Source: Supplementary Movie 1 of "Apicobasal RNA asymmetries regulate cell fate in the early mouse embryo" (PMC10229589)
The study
The authors image live mouse preimplantation embryos to follow where RNA as a whole sits inside the cells (blastomeres), and ask how it is positioned and whether this matters for cell fate.

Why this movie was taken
It is part of the basic description of RNA at the 16-cell stage. It shows a live embryo with no drug or knockdown mentioned. Magenta is RNA, labelled with a microinjected fluorescent RNA-selective dye (F22 in the main experiments); it shows RNA in general, not one transcript. White/grey is Membrane-GFP, outlining the cells. Outer blastomeres have an apical side facing the outside of the embryo and a basal side facing inwards. The whole embryo is shown first in 3D; a later playback, labelled '3D cropped cell', shows a cropped 3D view of a single blastomere, with added yellow arrowheads and text. The printed clock (h:m:s) reads 00:00:00 in the first frame and 09:51:47 in the last; it may restart for the playback. The frame interval is not stated for this movie. Scale bar 10 µm.

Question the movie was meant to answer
How is RNA distributed within outer blastomeres during the 16-cell stage, and does this distribution change over time?

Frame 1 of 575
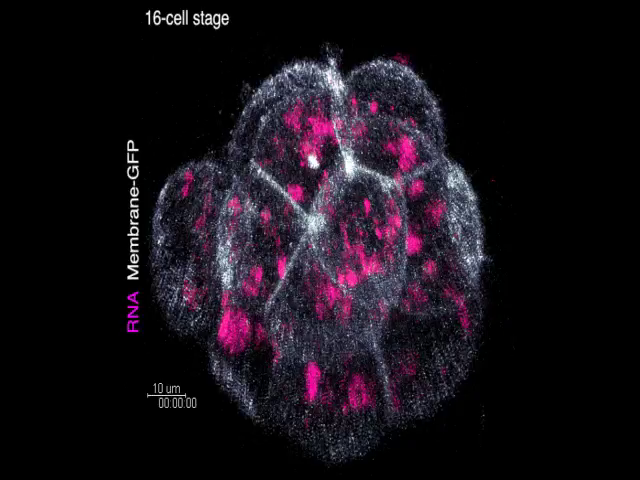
The system is a mouse embryo at the 16-cell stage, when blastomeres first differ in position. In general, divisions of the polarised 8-cell embryo produce outer cells, which keep a contact-free apical surface and mostly become trophectoderm, and inner cells, which are enclosed by neighbours and mostly join the inner cell mass. Membrane-GFP outlines the cells, while the dye reports RNA as a whole: ribosomal RNA, which normally dominates the total, plus messenger and other RNAs, in nucleoli as well as cytoplasm. The experiment asks whether outer cells place this RNA evenly along their apical-basal axis, and whether that arrangement shifts before they divide again.

At the start, the blastomeres adhere along straight shared contacts that meet at strongly GFP-positive junctions, yet several outer cells still bulge outward with rounded free surfaces, so compaction looks incomplete or some cells may have rounded recently. RNA is far from uniform: each cell holds discrete patches of differing size, with RNA-poor regions between them, and much of the free cortex carries little signal. Some compact bodies could be nucleoli and the looser clusters cytoplasmic RNA, but no nuclear marker separates them. Because this 3D view overlays depths, an apical or basal bias cannot yet be assigned.

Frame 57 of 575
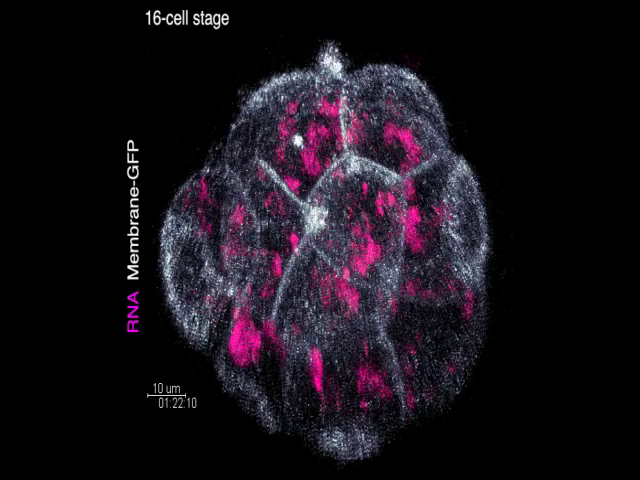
The outer cells are reorganising their RNA inside a largely stable epithelial framework. Over about 80 minutes no cell visibly divides, and the main junctions keep the same neighbours, so these RNA changes belong to interphase rather than to being partitioned at mitosis. In the central cell, several scattered patches give way to fewer, larger clusters. In its upper-right neighbour, the RNA spreads into an arc around an RNA-poor area that could be the nucleus, and in the flank cell separate patches become a more continuous band beside the shared contact. The large patch in the lower-left cell persists, so remodelling differs between cells.

Clustering over tens of minutes could reflect cytoskeletal transport of RNA-rich cytoplasm or organelles, although patches overlapping in depth could look merged. A compact GFP-positive body, possibly an endosomal compartment, also shifts several micrometres within its cell, consistent with a mobile interior. The contacts bend modestly, but rounded free surfaces remain. An apical-basal direction still cannot be read from this view.

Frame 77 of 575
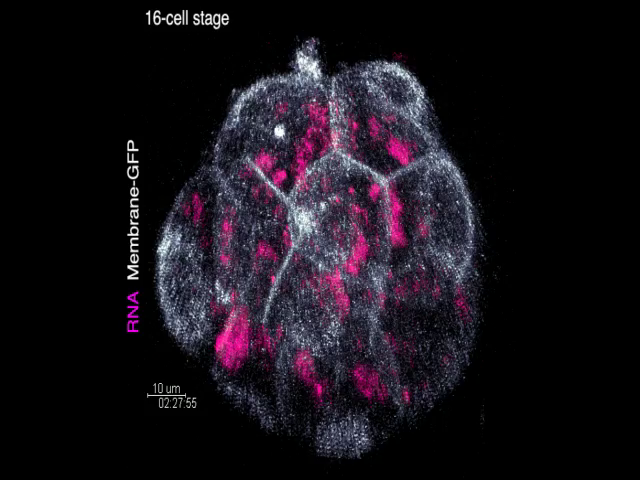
The outer cells keep moving their RNA during interphase, and in several it now gathers beside cell-cell contacts. Over about 66 minutes, the upper-left cell gradually clears RNA from around its compact GFP-positive body, leaving a band along the contacts with its upper-right and central neighbours and clumps by the opposite contact. The upper-right cell's arc breaks up, leaving its largest patch near the lower contacts, while the right flank cell's RNA narrows into a strip beside the central cell. This could reflect a basolateral bias, with cytoskeletal transport or anchoring of RNA-rich cytoplasm or organelles, but a nucleus displacing cytoplasm toward the borders would look similar in projection.

The central cell's larger clusters were not a stable endpoint: they disperse, then re-form as elongated strands. The large lower-left patch still persists. The contact above the central cell straightens into a sharper angle, suggesting changing junctional tension, while neighbours stay the same and no division is visible.

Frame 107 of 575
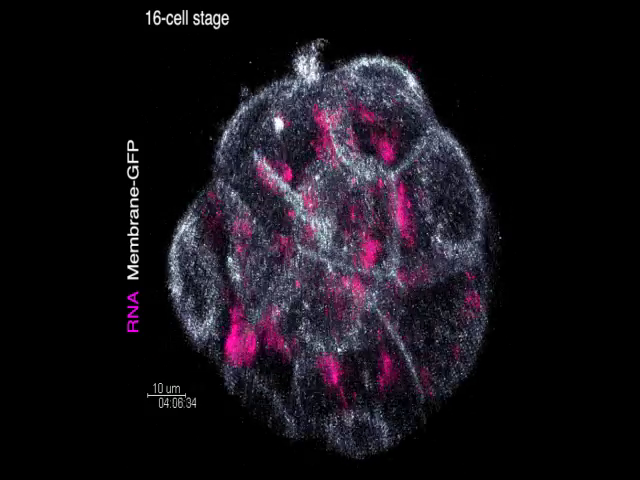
The outer cells now hold RNA against cell-cell contacts for much longer than individual patches take to change shape, which strengthens the case for a basolateral bias. Over about 99 minutes, the right flank cell keeps its strip beside the central cell. The upper-left cell gathers separate clumps into a compact cluster at its lower-left contact, while its long band shortens: the part by the central cell thins and the part by the upper-right cell remains. Its interior and free cortex stay RNA-poor. Anchoring of RNA-rich cytoplasm or organelles is possible, but nuclear exclusion would also leave such a pattern.

The junctions are remodelling too. The upper-right cell's lower border bows toward the central cell, probably reflecting shifting tension or pressure. A transverse contact becomes clear below the central cell without visible rounding, so it more likely came into view than formed by division. The strands I assigned to the central cell therefore probably belonged to two cells.

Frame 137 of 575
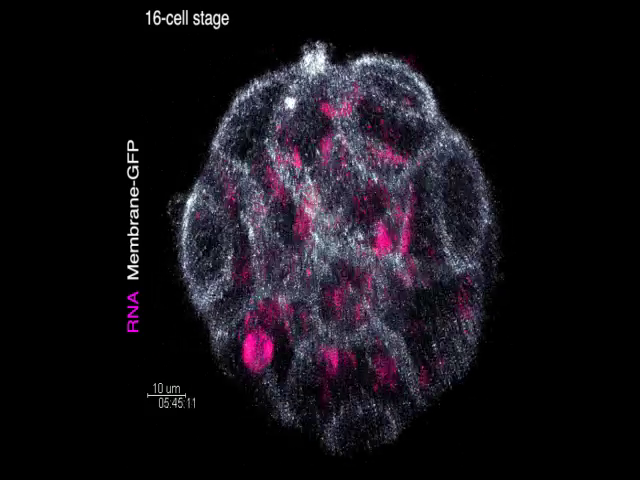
The outer cells keep RNA against their contacts although individual clusters are rebuilt, so the bias outlasts any single cluster. Over about 99 minutes, the cell left of centre gathers a patch along its central-side contact, leaving an RNA-poor area beside it. The upper-right cell's RNA flattens into a strip along its lower contact. The right flank strip thins and fades, so sites of accumulation are not permanent. Transport and anchoring of RNA-rich cytoplasm are plausible, but nuclear exclusion, overlap in depth and slight rotation could also make clusters seem to re-form.

The left cell bulges less and its notch with the cell above becomes shallower, as compaction would produce. Several contacts also broaden and tilt, and internal landmarks shift, so some rotation of the embryo probably contributes. No division is visible.

The large lower-left patch rounds from about 14 by 8 µm into a smooth oval of about 11 by 8 µm, separating from the diffuse RNA above it. I had treated it as a cytoplasmic cluster, but it could be a polar body or fragment, so it is weak evidence for RNA polarity.

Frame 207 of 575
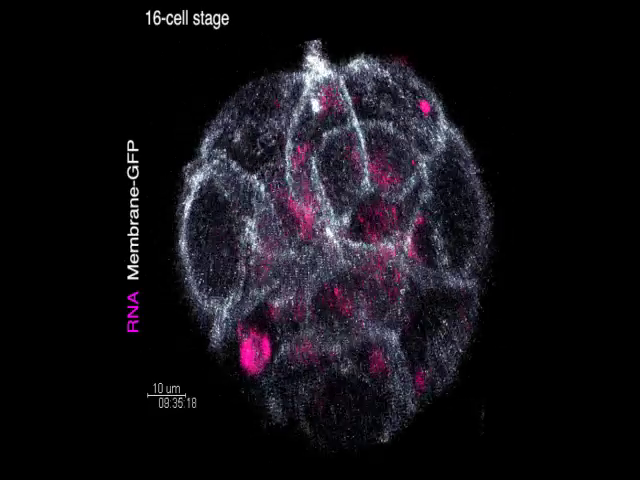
Outer cells are flattening onto their neighbours, and RNA now lies mostly toward the embryo's interior, as expected for a basal bias. Over almost four hours the flank notches become shallower and membranes sharpen, consistent with continuing compaction. The left flank cell's outer side and much of the upper-right cell's free surface remain RNA-poor, while diffuse RNA clusters persist around the central contacts. The right flank strip shortens and dims. RNA signal over the embryo also falls by about a fifth while Membrane-GFP hardly changes; the oval lower-left body does not dim, so uniform bleaching fits poorly, and dispersal, RNA loss or clusters turning deeper are possible.

The cell carrying the GFP-positive body gradually resolves as a wedge tapering toward the surface. Apical constriction, which internalises some cells at this stage, could do this, but rotation exposing its sides is equally plausible, especially as an arched outline of a cell at another depth also comes into view across it. The wedge holds RNA both near its narrow tip and deeper, so not every cell fits a simple basal pattern. Its side membrane shows that my earlier "upper-left cell" probably combined two cells, weakening that polarity reading.

A compact RNA-positive spot appears late near the upper-right surface, possibly a fragment. No division is visible.

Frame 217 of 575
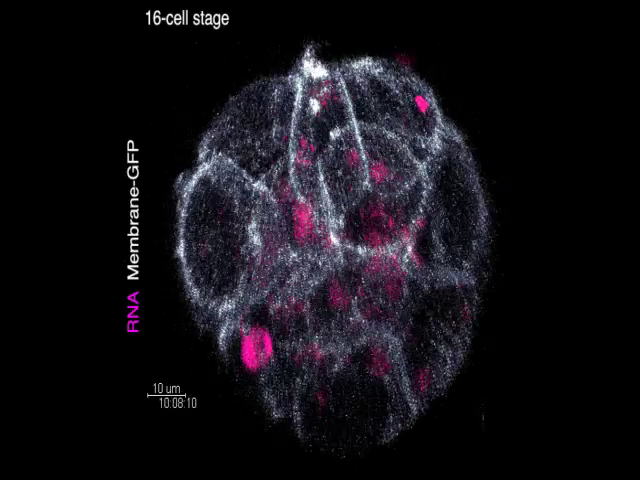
Some deep RNA is condensing while the zones near the outer surfaces stay poor in RNA or lose it, but the clusters do not clearly become fewer. Over about 33 minutes, the wedge cell's RNA beside the GFP-positive body thins toward the tip. Just right of the wedge's side membrane, a diffuse patch about 10 µm long rounds into a cluster 5-6 µm across, and a smaller cluster sharpens on the other side of that membrane. Both lie within an arched outline that crosses the wedge at another depth, so they may belong to an inner cell. RNA at the wedge's base becomes a more upright block without shrinking. The left flank cell's outer region remains almost empty. Local condensation explains the shrinking patch without net inward transport, and the rounded clusters could also be nucleoli.

The wedge's left membrane straightens and its outer end broadens, which weakens my earlier suggestion of apical constriction; relaxation or a slight turn of the embryo fits better. The small RNA-positive body near the upper-right surface persists intact, so it is probably a fragment rather than a passing cytoplasmic cluster. No division is visible.

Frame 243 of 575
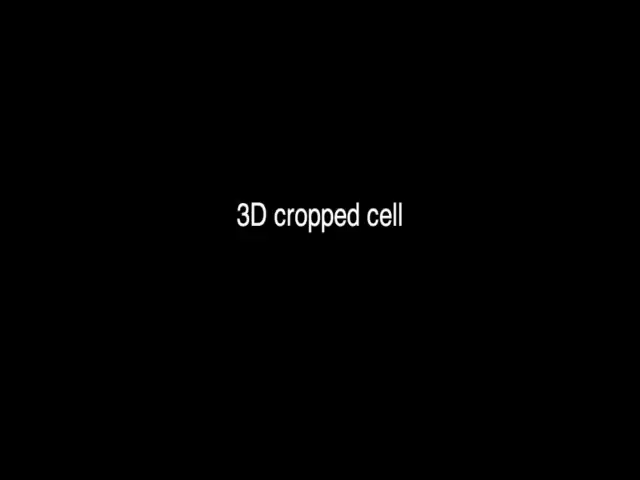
The embryo shows no new behaviour here: the clock stays at 10:08:10 while the last whole-embryo view is held, and the title card then introduces a single cropped blastomere. The whole-embryo record therefore ends after about ten hours with no visible division, so the RNA rearrangements seen so far most likely belong to a long interphase.

At this endpoint, several outer cells have RNA-poor regions near the surface and RNA clusters deeper in, but the wedge cell still holds some RNA near its outer tip. The bias is therefore partial and differs between cells. RNA signal over the embryo is also more than 40% below its starting level, while Membrane-GFP has stayed nearly constant and the lower-left body has not dimmed. Some apparent clearing near the surfaces may thus reflect dispersal, turnover or clusters moving deeper rather than relocation to the basal side.

Isolating one cell should remove most of the overlap between cells. RNA enriched on the basal side of the nucleus, with little on the apical side, would support true polarity, while RNA all around the nucleus would favour simple nuclear exclusion.

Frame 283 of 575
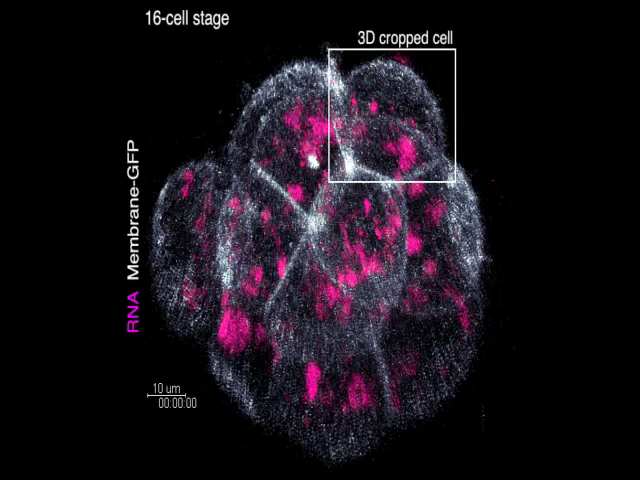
The embryo has not returned to an earlier state: the clock restarts at 00:00:00, and this is the opening 16-cell view again, now with one outer blastomere chosen for cropping. That cell has a clear geometry, with a domed, contact-free surface that should be apical and a lower border anchored at a strongly GFP-positive junction with its neighbours.

Its RNA is already uneven at the start. The largest cluster lies deep, near the lower contacts, while only small spots reach further out and the outer dome is almost empty. A basal bias may therefore predate the rearrangements I described, so the deep patch I noted after the arc broke up need not be a newly formed position.

A faint curved membrane crosses this region, so the dome and deeper part may belong to overlapping cells. The crop should show whether the cluster and RNA-poor dome share one cytoplasm.

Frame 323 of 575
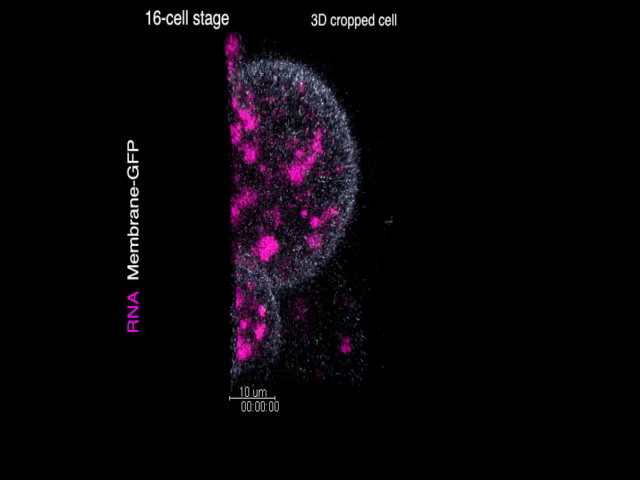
No time has passed, since the clock still reads 00:00:00; the crop shows the chosen outer blastomere at its starting state, apparently turned to a side view. Its smooth, convex free surface is presumably apical, with the embryo's interior toward the straight cut face, which is a crop boundary rather than a basal membrane.

At this point the RNA is patchy but only loosely polarised. Several clusters lie along the deep side and a compact one sits near the junction with the lower neighbour, but an elongated cluster occupies mid-cell and smaller ones come within a few micrometres of the free cortex. My earlier description of the outer dome as almost empty was therefore too strong. No single RNA-free nucleus stands out, so nuclear exclusion, nucleoli and cytoplasmic clusters cannot yet be separated.

By the scale bar the dome spans almost 50 µm, against about 30 µm for the boxed cell in the whole embryo. Stretching along the imaging depth could explain this, but the crop may also hold more than one cell; part of an RNA-rich neighbour is certainly included. This mixed pattern is therefore only a provisional baseline: later loss from the apical half of a clearly bounded cell would be stronger evidence for developing polarity.

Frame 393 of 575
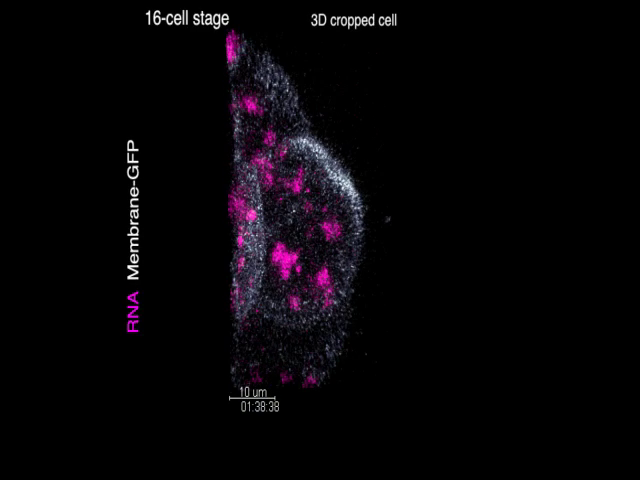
The outer blastomere now shows a clear deep boundary, and its RNA is being regrouped without yet leaving the apical half. By 16 minutes a strongly GFP-positive contact separates it from an inner neighbour, and the elongated mid-cell RNA cluster is gone. The free surface shrinks abruptly at the same moment, yet at the same clock times in the whole embryo the chosen cell kept its outline and its main RNA patch. The cropped region has therefore most likely shifted, rather than the cell having divided. The deep clusters in my baseline may have belonged partly to neighbours, so the cell can be followed reliably only from here.

Over the next 80 minutes the largest cluster, about 6 µm across, stays in the deeper half while changing shape, and smaller clusters persist within a few micrometres of the apical cortex. The basal third holds roughly 40% of the cell's RNA signal at first and about half by 1:22. This fits local regrouping with a weak inward bias better than a wholesale basal shift. An RNA-poor area between clusters could be the nucleus.

The rounded apical dome becomes flatter and more angular, and a neighbour extends alongside its shoulder, consistent with compaction. Membrane-GFP brightens along the flattened upper surface, perhaps from membrane folding or an edge-on view.

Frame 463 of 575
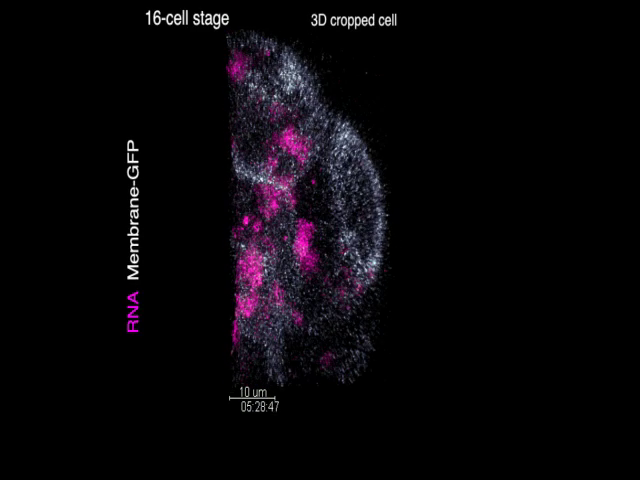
The outer blastomere is developing a basal RNA bias. At the start of this interval its clusters are spread through the cytoplasm. By 2:44 the upper apical half has lost its clusters, and by 3:17 the two brightest both lie against the inner cells: the largest within about 2 µm of the contact, and an upper one beside the junction between two inner cells. The upper one soon merges in view with a neighbour's RNA. The rest forms a chain toward the lower free cortex, and by 4:06 its deep part has become one elongated mass, about 10 µm long, along the contact. It persists while the clusters nearer the apical surface shrink and dim.

The basal third's share of the cell's RNA signal rises from about half at 2:11 to about 85% by 5:28. My earlier reading of local regrouping therefore held only for the first hours. The approach of clusters to one place and their retention there fit inward transport and anchoring. However, the cell's total signal roughly halves without a lasting gain on the basal side, so apical dispersal, turnover or clusters leaving view probably create much of the bias. No filament is labelled, so a microtubule route is a guess. The RNA-poor middle could be the nucleus, but nuclear exclusion alone would not easily explain so little RNA right up to the apical surface.

The apical membrane broadens from a thin edge into a wide sheet, so the cell has probably tilted, which may exaggerate the shift.

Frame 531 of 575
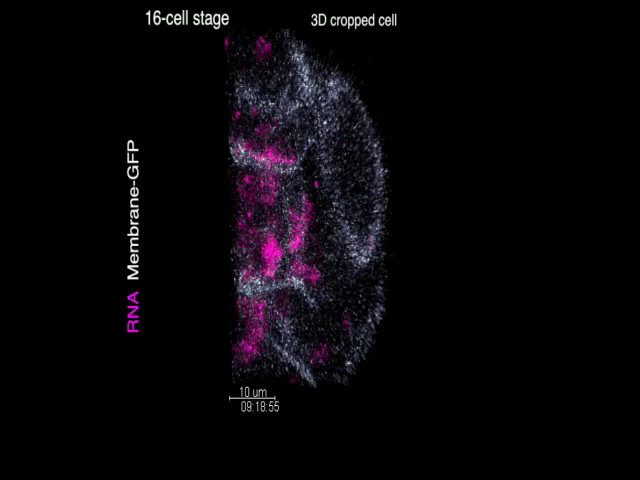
The outer blastomere keeps its basal RNA bias for nearly four more hours, as the rest of the cell empties. The elongated mass stays by the contact with the inner cells, narrowing from a thick cluster into a thin strip, so RNA is retained there even as its shape changes. A second pool appears to join it: small clusters in the lower apical half give way by 7:24 to an oblique streak reaching the deep corner, which shortens to a patch there by 7:57. By 9:02 faint RNA links patch and strip, and a narrow gap is back at 9:19. The apical side is then almost RNA-free.

The basal third's share rises from about 85% to 95% of the cell's signal. Basal signal itself holds roughly steady until about 8:45 and then declines, so this is retention plus apical loss more than continued accumulation. The second pool's order suggests some inward transport, perhaps along the cytoskeleton, though some of these clusters may have belonged to the lower neighbour.

Inner cells retain broader RNA patches, so the strip form is not universal. A GFP-positive contact is clear between two inner RNA masses by 8:46; no rounding precedes it, so turning into view is likelier than division. The outer cell's RNA fades more than that of the inner cells beside it, so dispersal or turnover probably adds to any bleaching.

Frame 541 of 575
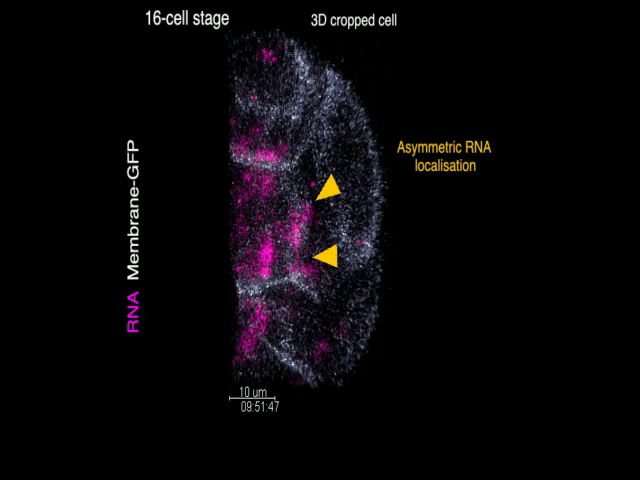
The outer blastomere holds its basal RNA bias to the end of the record, and its two deep pools again form one nearly continuous band. The strip by the inner-cell contact stays in place for these 33 minutes, and by 9:35 weak RNA signal bridges the gap to the patch in the deep corner, supporting my earlier idea that the pools join. The arrowheads mark this band as asymmetric RNA. The broad apical side stays almost empty apart from one small spot and faint signal near the surface, so more than 90% of the cell's remaining RNA signal lies in its basal third. Anchoring could hold it there, but no clear inward movement is visible now.

The strip dims and blurs by 9:51 while the nearby inner-cell mass stays bright but narrows, so bleaching alone is unlikely; dispersal or a slight tilt could contribute. GFP signal overlaps the strip, so some of its RNA may lie across the contact.

The lower outer neighbour still carries clusters nearer its free surface, so the bias varies between cells. No division is visible, which places this asymmetry in interphase; whether it affects daughter fate remains untested here.

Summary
Outer blastomeres of this 16-cell mouse embryo come to hold their RNA mostly toward the embryo's interior during a long interphase, while flattening onto their neighbours. At 0:00, RNA lies in scattered patches and several free surfaces bulge. By about 4 h in the whole-embryo view, several cells hold RNA beside cell-cell contacts. By about 10 h the outline is smoother, consistent with compaction.

The cropped cell gives the clearest sequence. Its basal third holds about 40% of its RNA signal at 0:32 and about half by 2:11. By 3:17 the brightest clusters lie against the inner cells, and by 5:28 the basal share is about 85%. The RNA persists there as an elongated mass that narrows to a strip. Between about 7:24 and 9:02 a second pool moves deeper and joins it faintly, and the basal share ends above 90%.

Clusters approaching the contact fit inward transport and basal anchoring, but the cell's total RNA signal falls by more than half and basal signal does not rise lastingly, so apical dispersal or turnover probably contributes strongly. No motor, filament or anchor is labelled here; in other embryos of this study, RNA foci are reported to travel along microtubules and with lysosomes. No division was visible.

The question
Partly answered. The cropped outer blastomere changes from patchy, loosely polarised RNA to a basal band with an almost empty apical side. Frame 393 (1:38) shows the dispersed state, frame 463 (5:28) the bias established, frame 531 (9:19) its retention and frame 541 (9:51) the marked endpoint. In the whole embryo, frames 107 and 207 show RNA beside contacts and toward the interior in several cells, but overlapping depths weaken that reading.

One cell is followed closely. Its cropped region apparently shifts between 0:00 and 0:16, when the whole embryo hardly changes, so the 0:00 crop is not a safe baseline, and the cell later seems to tilt. Some strip RNA may lie across the contact. Neighbours vary, so the movie shows that basal asymmetry can develop, not how general it is, its mechanism or its effect on fate.

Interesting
1. RNA lies on both sides of some contacts at 9:51, including contacts between deeper cells. Adhesion sites might attract or anchor RNA from both sides. Confidence is low to moderate, because projection can create such pairing. Single optical sections and mosaic E-cadherin depletion would test it.

2. RNA signal falls by more than 40% over the whole embryo in ten hours, while Membrane-GFP stays nearly constant and a dye-rich body, possibly a polar body, does not dim. Apical RNA might be lost or dispersed faster than basal RNA, so polarity could arise partly by selective retention. The fall is clear; its cause is not, because bleaching, dye redistribution and depth could contribute. Photoconverting a tagged RNA on one side of the cell, with a bleaching control, would separate loss from transport.

3. A compact GFP-positive body moves about 11 µm closer to the embryo's edge between 0:00 and 4:06, as RNA clears around it, and then stays there. It could be an endosomal compartment travelling toward the apical side, opposite to RNA. Nearby contacts move less, so turning alone is an unlikely cause, but its identity and true direction are uncertain. Imaging RAB11 with microtubules and RNA, tracked relative to the nucleus, would test this.

